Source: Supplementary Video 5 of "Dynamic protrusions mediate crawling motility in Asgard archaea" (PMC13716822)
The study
The authors set up oxygen-free live-cell microscopy of Asgard archaea, which are considered the closest known prokaryotic relatives of eukaryotes, and examine the shape and behaviour of cells attached to glass, and the role of their actin cytoskeleton.

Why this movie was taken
It is part of the basic description of Candidatus Lokiarchaeum ossiferum, whose cells typically have a central cell body with thin protrusions. Untreated live cells from an enrichment culture were stained with NucBlue (cyan, DNA) and filmed by inverted DIC (grey) at 22 °C under N2/CO2. Two examples are stacked: top, two cell bodies close together; bottom, another cell (the caption calls these left and right). Columns: merge, DIC, DNA. One image per 60 s; the printed clock runs from 00:00 to 16:00 min. Frames may be repeated in the file. Scale bars 2 µm.

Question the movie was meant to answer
Where is the DNA in living cells over time, and how does its position and shape relate to the shape of the cell?

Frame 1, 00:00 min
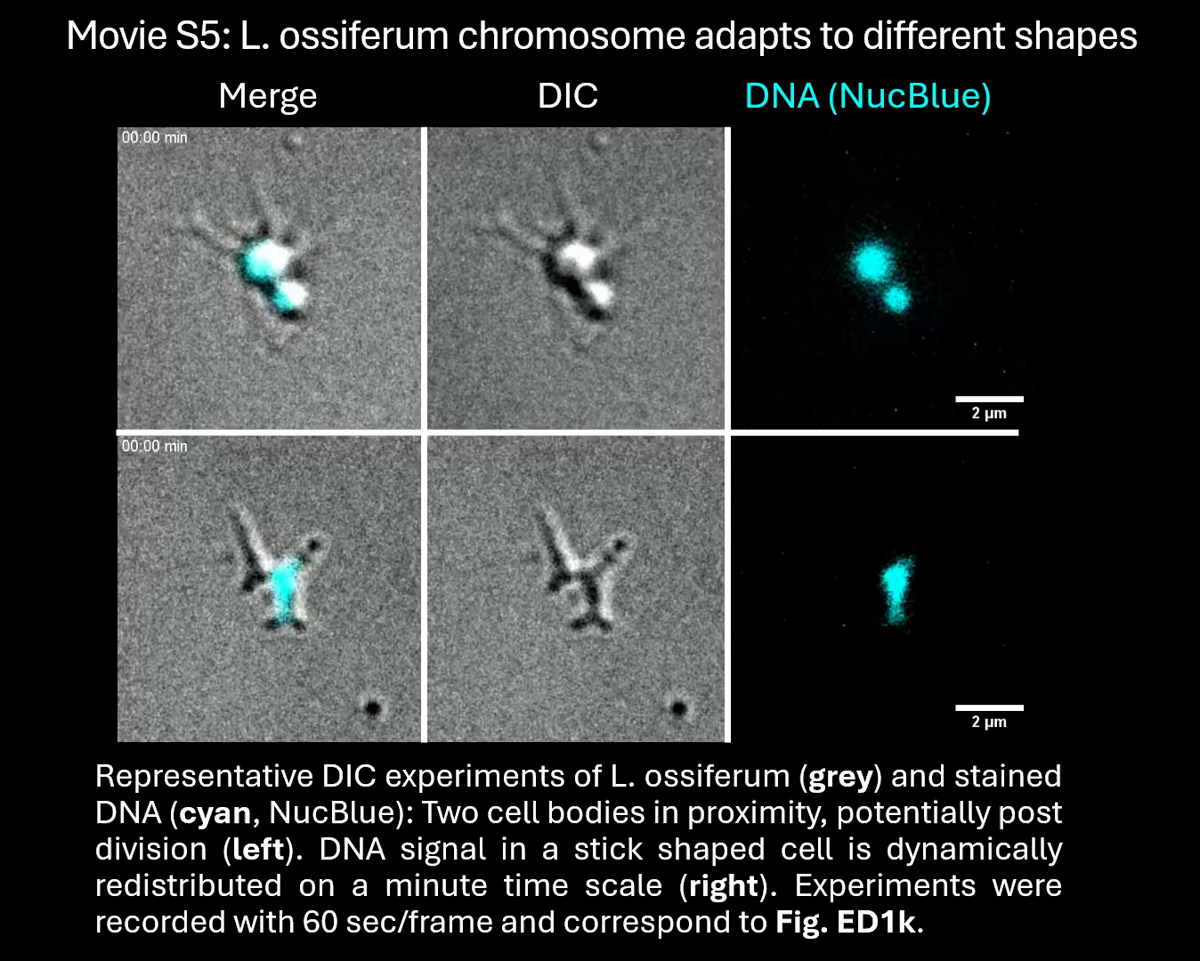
Lokiarchaeum ossiferum is an Asgard archaeon whose cells typically have a small central body bearing thin protrusions. Earlier cryo-tomography found actin filaments in both the body and the protrusions, and internal membrane-bound compartments in only two instances (PMC9834061). The chromosome therefore probably lies in the cytoplasm, where cell-body geometry, DNA-binding proteins and crowding could all shape it. NucBlue, a Hoechst dye that binds the DNA minor groove, reports where the chromosome sits, while DIC outlines the cell; the movie asks whether the two shapes change together.

In the first example, two rounded bodies nearly touch, and each holds one compact, round DNA mass, about 1.2 µm across in the larger and 0.8 µm in the smaller. The slender protrusions carry no detectable DNA. The pair may be sisters after division, as the caption suggests, but two neighbours that met, or two bodies of one cell, would look the same, and the unequal masses do not decide it.

The second cell has no round body and is a branched stick. Its DNA is drawn into a wedge about 2 µm long, broad where the arms meet and narrowing along the shaft, with a slight extension toward one arm; the long arm appears empty. The chromosome thus already matches each cell's form, probably through confinement, though one time point cannot show what shapes it.

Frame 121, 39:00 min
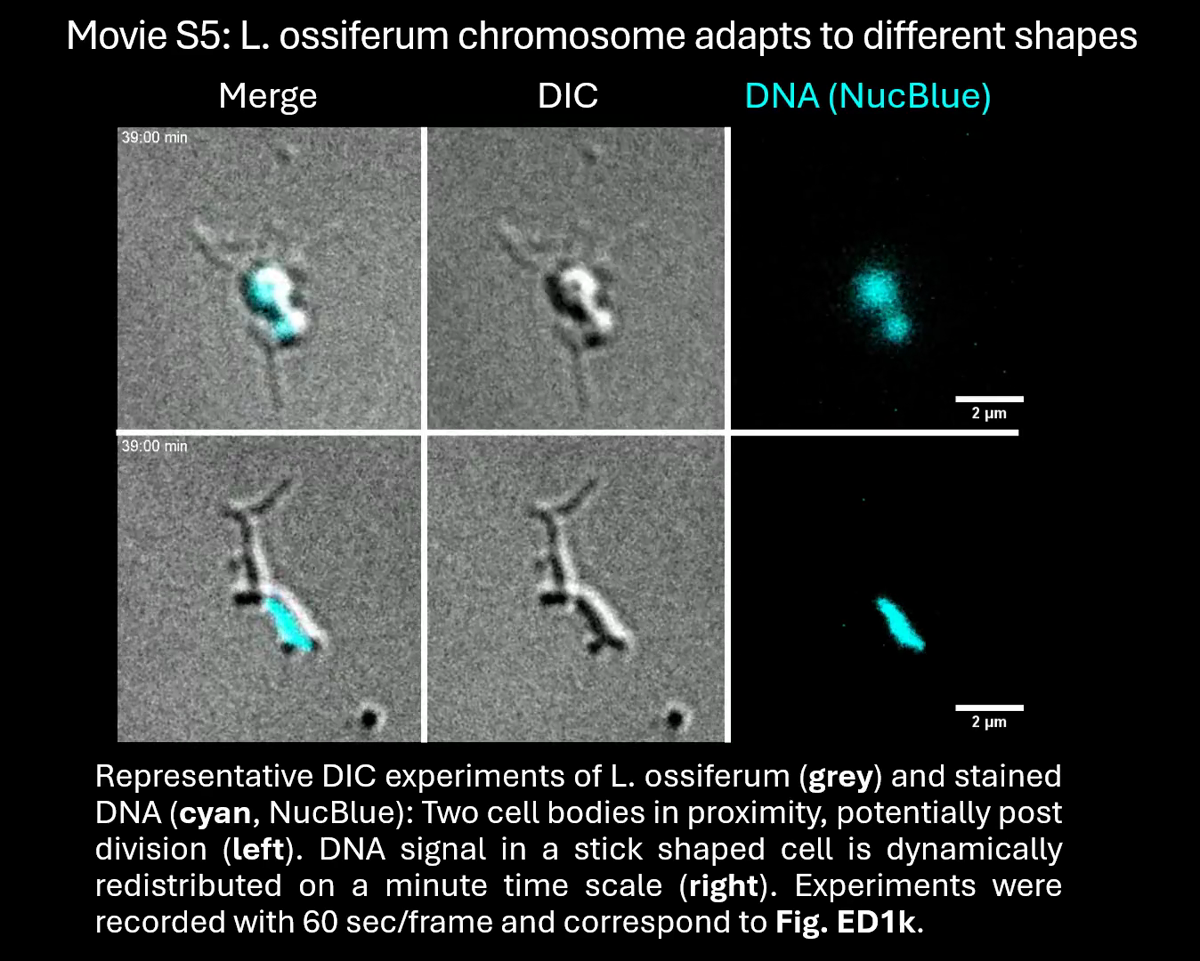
The branched cell remodels its arms over 39 minutes, and its chromosome changes shape with them. The DNA turns from a wedge into a triangle with short prongs within the first 5 to 10 min, then draws out into a thin Y at about 22–33 min, with prongs running into the side arm, the shaft and the junction. At 33 min the side arm swings toward the shaft and its DNA prong swings with it. By 35 min the DNA has drawn in to a blunt wedge that stops where a new, slender arm about 2.5 µm long begins. The prongs return for a minute at 37 min, and by 39 min both distal arms are gone and the DNA is a single rod about 2 µm long in the remaining shaft. The arms probably retracted, since no DNA signal is left where they lay. A chromosome with no envelope around it could flow passively into available cytoplasm, which strengthens the confinement idea, but active pulling by the cytoskeleton is not excluded.

Confinement has limits: the opposite long arm extends and forks at its tip yet shows no detectable DNA, perhaps because it is too narrow or crowded.

The paired bodies keep two round DNA masses and do not separate, while their protrusions turn over and a new one projects from the smaller body's side. DNA blurring there probably reflects focus, not decondensation.

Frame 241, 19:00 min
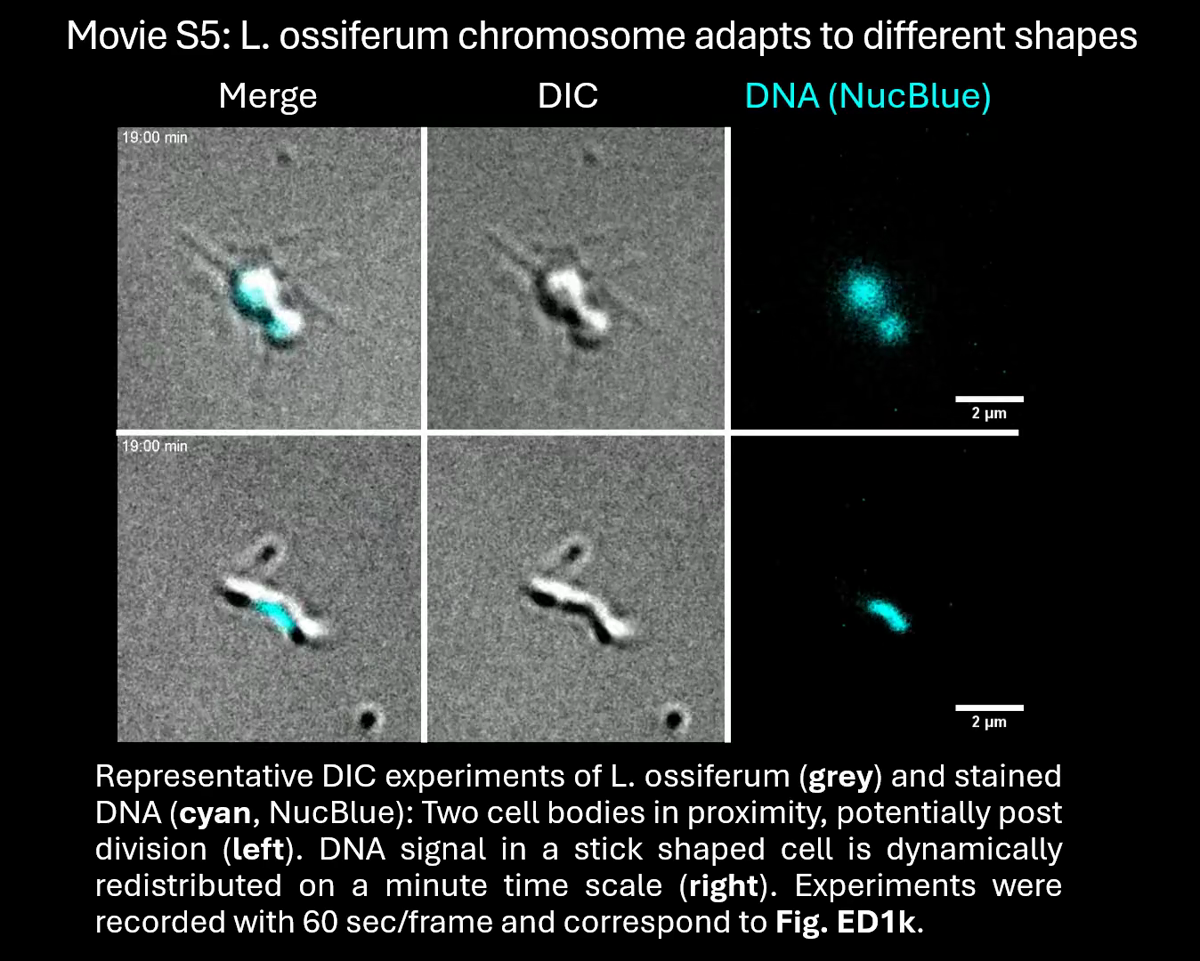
The chromosome of the stick-shaped cell stretches, recoils and then bends into a newly formed arm as the cell remodels, so its deformation is reversible. The clock passes the hour, making this interval 40 minutes. As the shaft lengthens and bends by 52 min, the DNA draws out into a bent thread about 3 µm long. It shortens to a rod by 59 min and becomes a compact wedge at 06 min as the shaft contracts.

In that same minute a slender arm appears beside the shaft's end. It is about 3 µm long by 08 min, and only then does the DNA spread along its base, forming an L by 09 min. As this arm swings across and shortens, the DNA turns into a J at 12 min and is now a short curved rod. The old shaft tip stays in one place as a small knob, so it is probably stuck to the glass.

This fits a flexible polymer spreading into space the cell has already made, with actin probably remodelling the cell, though neither actin nor force is visible. The forked arm is now a short stub, perhaps retracted or lifted off the glass. The DNA fades toward the stick's thick junction end, so that end is not clearly empty.

The paired bodies remain rounded and so do their two DNA masses, even as thin protrusions come and go. Protrusion turnover alone does not reshape the chromosome.

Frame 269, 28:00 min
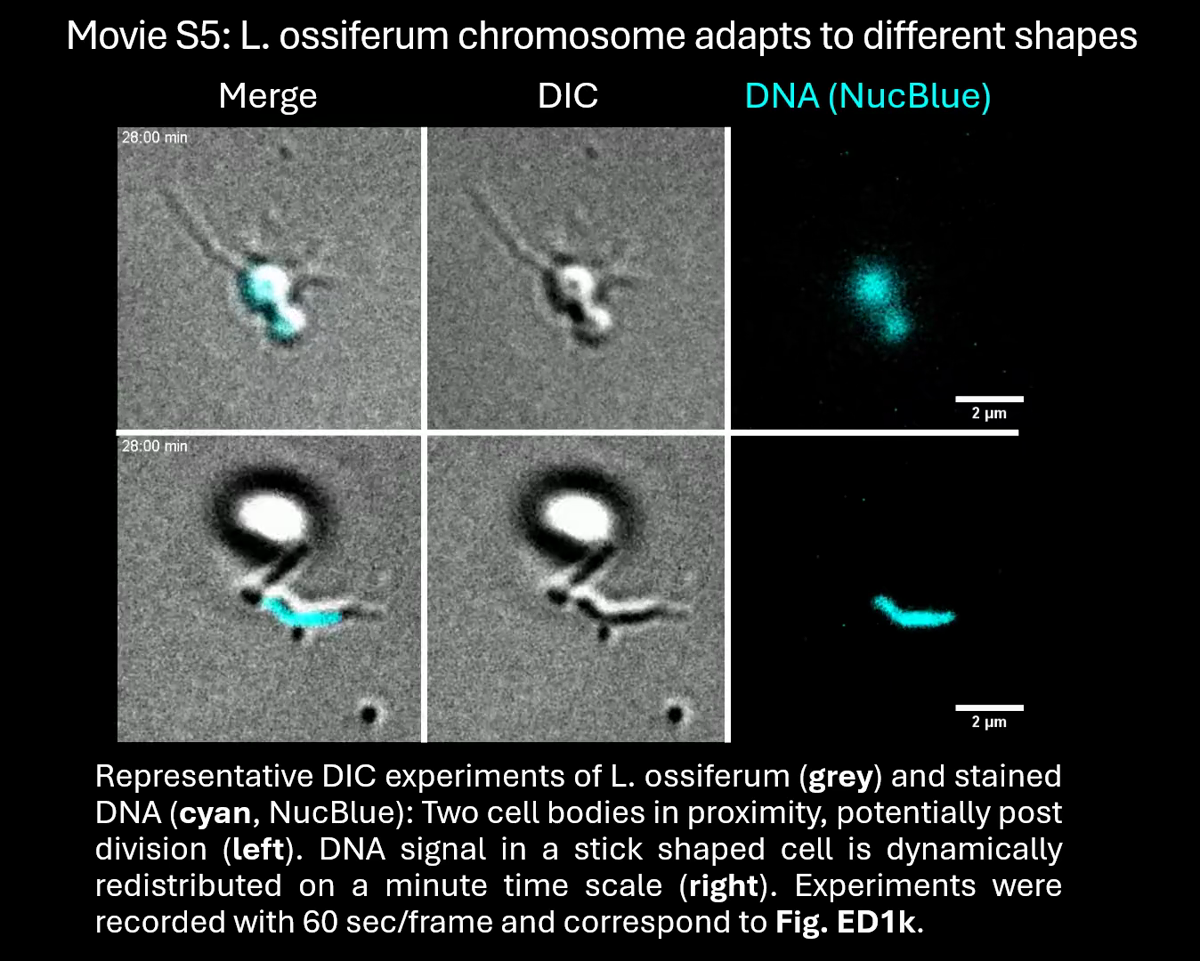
The chromosome of the stick-shaped cell moves into an arm that was empty minutes earlier. At 21 min a faint DNA signal first reaches back into the thick junction end of the stick, though not into the arm that rises from it. The DNA then bends and shortens to a wedge by 23 min. At 25 min it stops at the bend where a slender, DNA-free arm begins. At 26 to 27 min a thin DNA tail enters that arm, and by 28 min a bent rod about 2.5 µm long fills much of it, leaving only the fine tip empty. The DNA-filled part now looks thicker than the arm did at 25 min, so cytoplasm and chromosome probably flowed in together. Emptiness can thus be temporary, although active pulling remains possible. A drifting particle comes into view at 26 min, still a few micrometres away when the tail is already entering, so it did not start this.

The arm at the other end alternates between short and long within minutes and stays essentially DNA-free. The earlier arm loss may therefore partly have been tilting out of focus, which could also exaggerate some DNA length changes.

The paired bodies keep two round DNA masses as their protrusions change.

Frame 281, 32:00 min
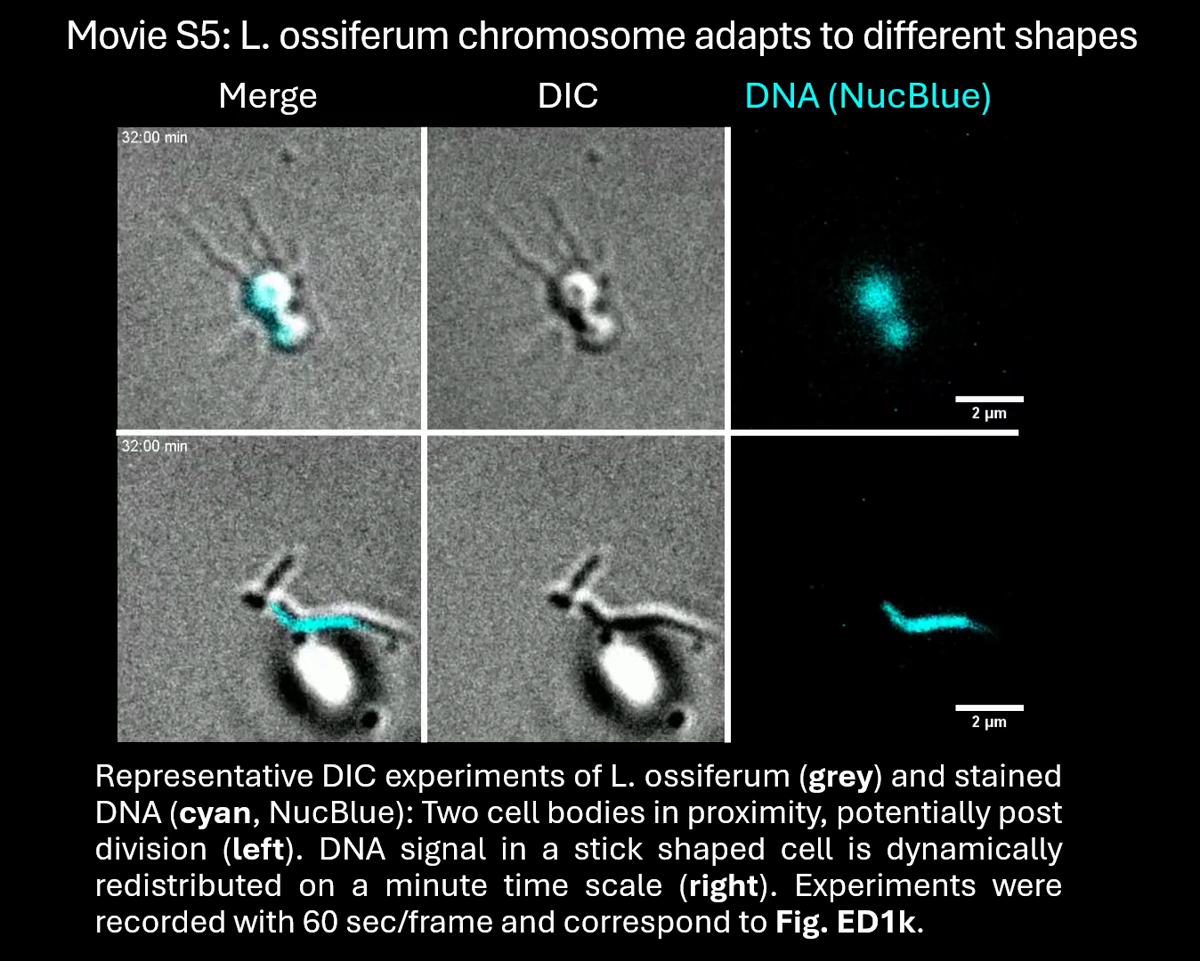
The chromosome of the stick-shaped cell extends further along its arm, but only after the arm itself has lengthened. At 29 min the arm has already grown well beyond its 28 min tip, yet the DNA has shortened to a V about 2 µm long that stops at a sharp kink, as it did at the bend at 25 min. As the kink opens, the DNA advances over the next three minutes to about 3.2 µm, led by a thin, fainter tail.

This order suggests that the cell makes the space first and the chromosome then spreads into it, with the kink probably acting as a temporary barrier. The tapering tail suggests that a small part of the chromosome leads, though pulling on that part would look similar. The drifting particle is absent during most of the extension, so it is unlikely to drive it.

The opposite arm swings and stays DNA-free. The paired bodies rearrange their protrusions, including two long ones now side by side, while both DNA masses stay round.

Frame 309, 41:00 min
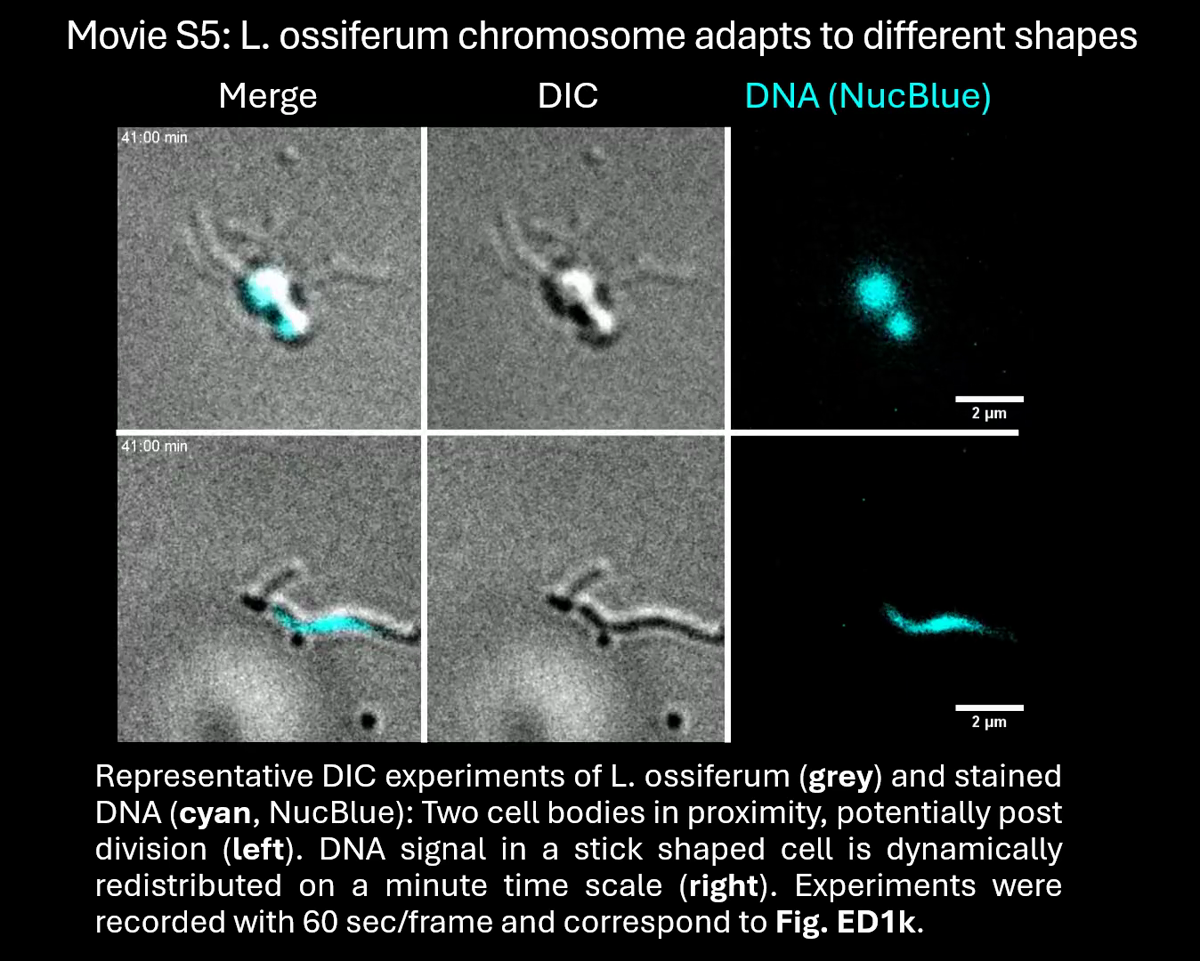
The chromosome of the stick-shaped cell fluctuates in length from minute to minute and does not simply follow the length of its arm. The DNA reaches about 3.7 µm with a faint tail at 34 min and 3.5 µm at 36 min, then draws back to about 3 µm at 37 to 39 min, even though the arm grows to the edge of the view at 38 min. At 40 to 41 min the DNA extends again to nearly 4 µm, with a faint tail leading and the brighter mass following the arm's new wave. The last extension comes after arm growth, but an almost equal one came before it, so the order of space first, DNA second is not strict. Arm room probably permits spreading without setting its length, and the faint tail may partly move in and out of focus. The arm was already long before the drifting particle returned at 40 min.

The chromosome lengthens at one end only: its other end stays near the junction with the opposite, DNA-free arm. That end may be tethered, or the junction may block it; the movie cannot distinguish these.

The paired bodies rebuild their protrusions while their DNA masses stay round and about 1.2 µm apart, centre to centre. The clearer gap at 41 min therefore probably reflects sharper focus, not separation.

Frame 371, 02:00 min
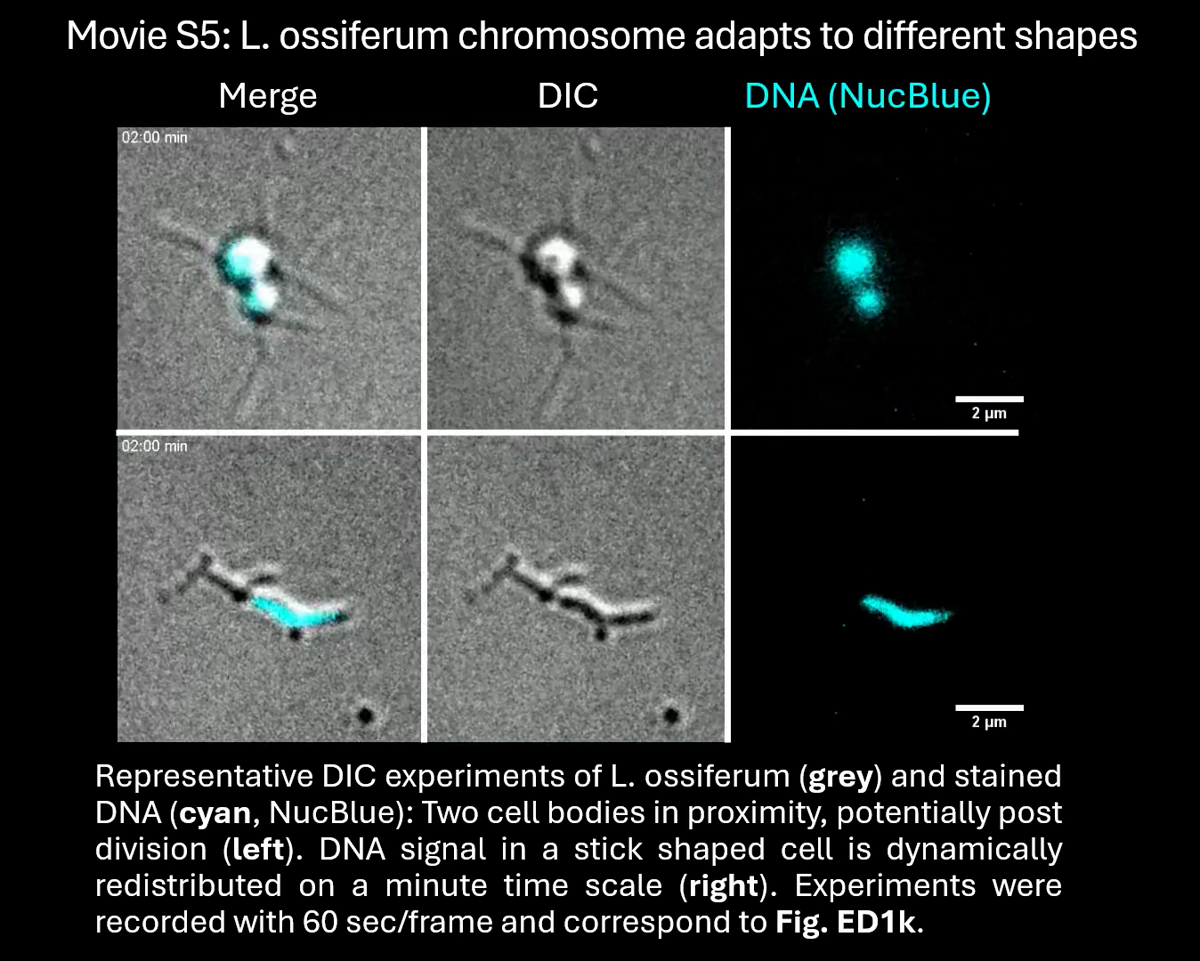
The stick-shaped cell sprouts a new arm from its junction while its DNA-bearing arm shortens, and the chromosome contracts and moves with the cell. The DNA first fluctuates, about 3 µm at 42 min but nearly 4 µm again at 45 and 49 min. Between 53 and 54 min the DNA-bearing arm loses about 1.4 µm, so its tip nearly meets the end of the DNA. In the same minute a new arm appears at the junction, beside the older short one, and is about 2.5 µm long by 55 min. Membrane and cytoplasm may have shifted from one arm to the other, though no flow is visible. The DNA shortens from about 3.5 to 2.8 µm.

The junction and the DNA's near end both move about 0.5 µm toward the new arm and keep their spacing of roughly 0.6 µm. An anchor fixed to the glass there is therefore unlikely, but an anchor or block carried with the junction remains possible. The new arm stays DNA-free, so added space alone does not ensure entry.

The paired bodies move about 1 µm together and turn slightly between 58 and 02 min, far more than the background shifts. They are probably attached, by an incomplete division or by adhesion. Their DNA stays in two round masses despite protrusion turnover.

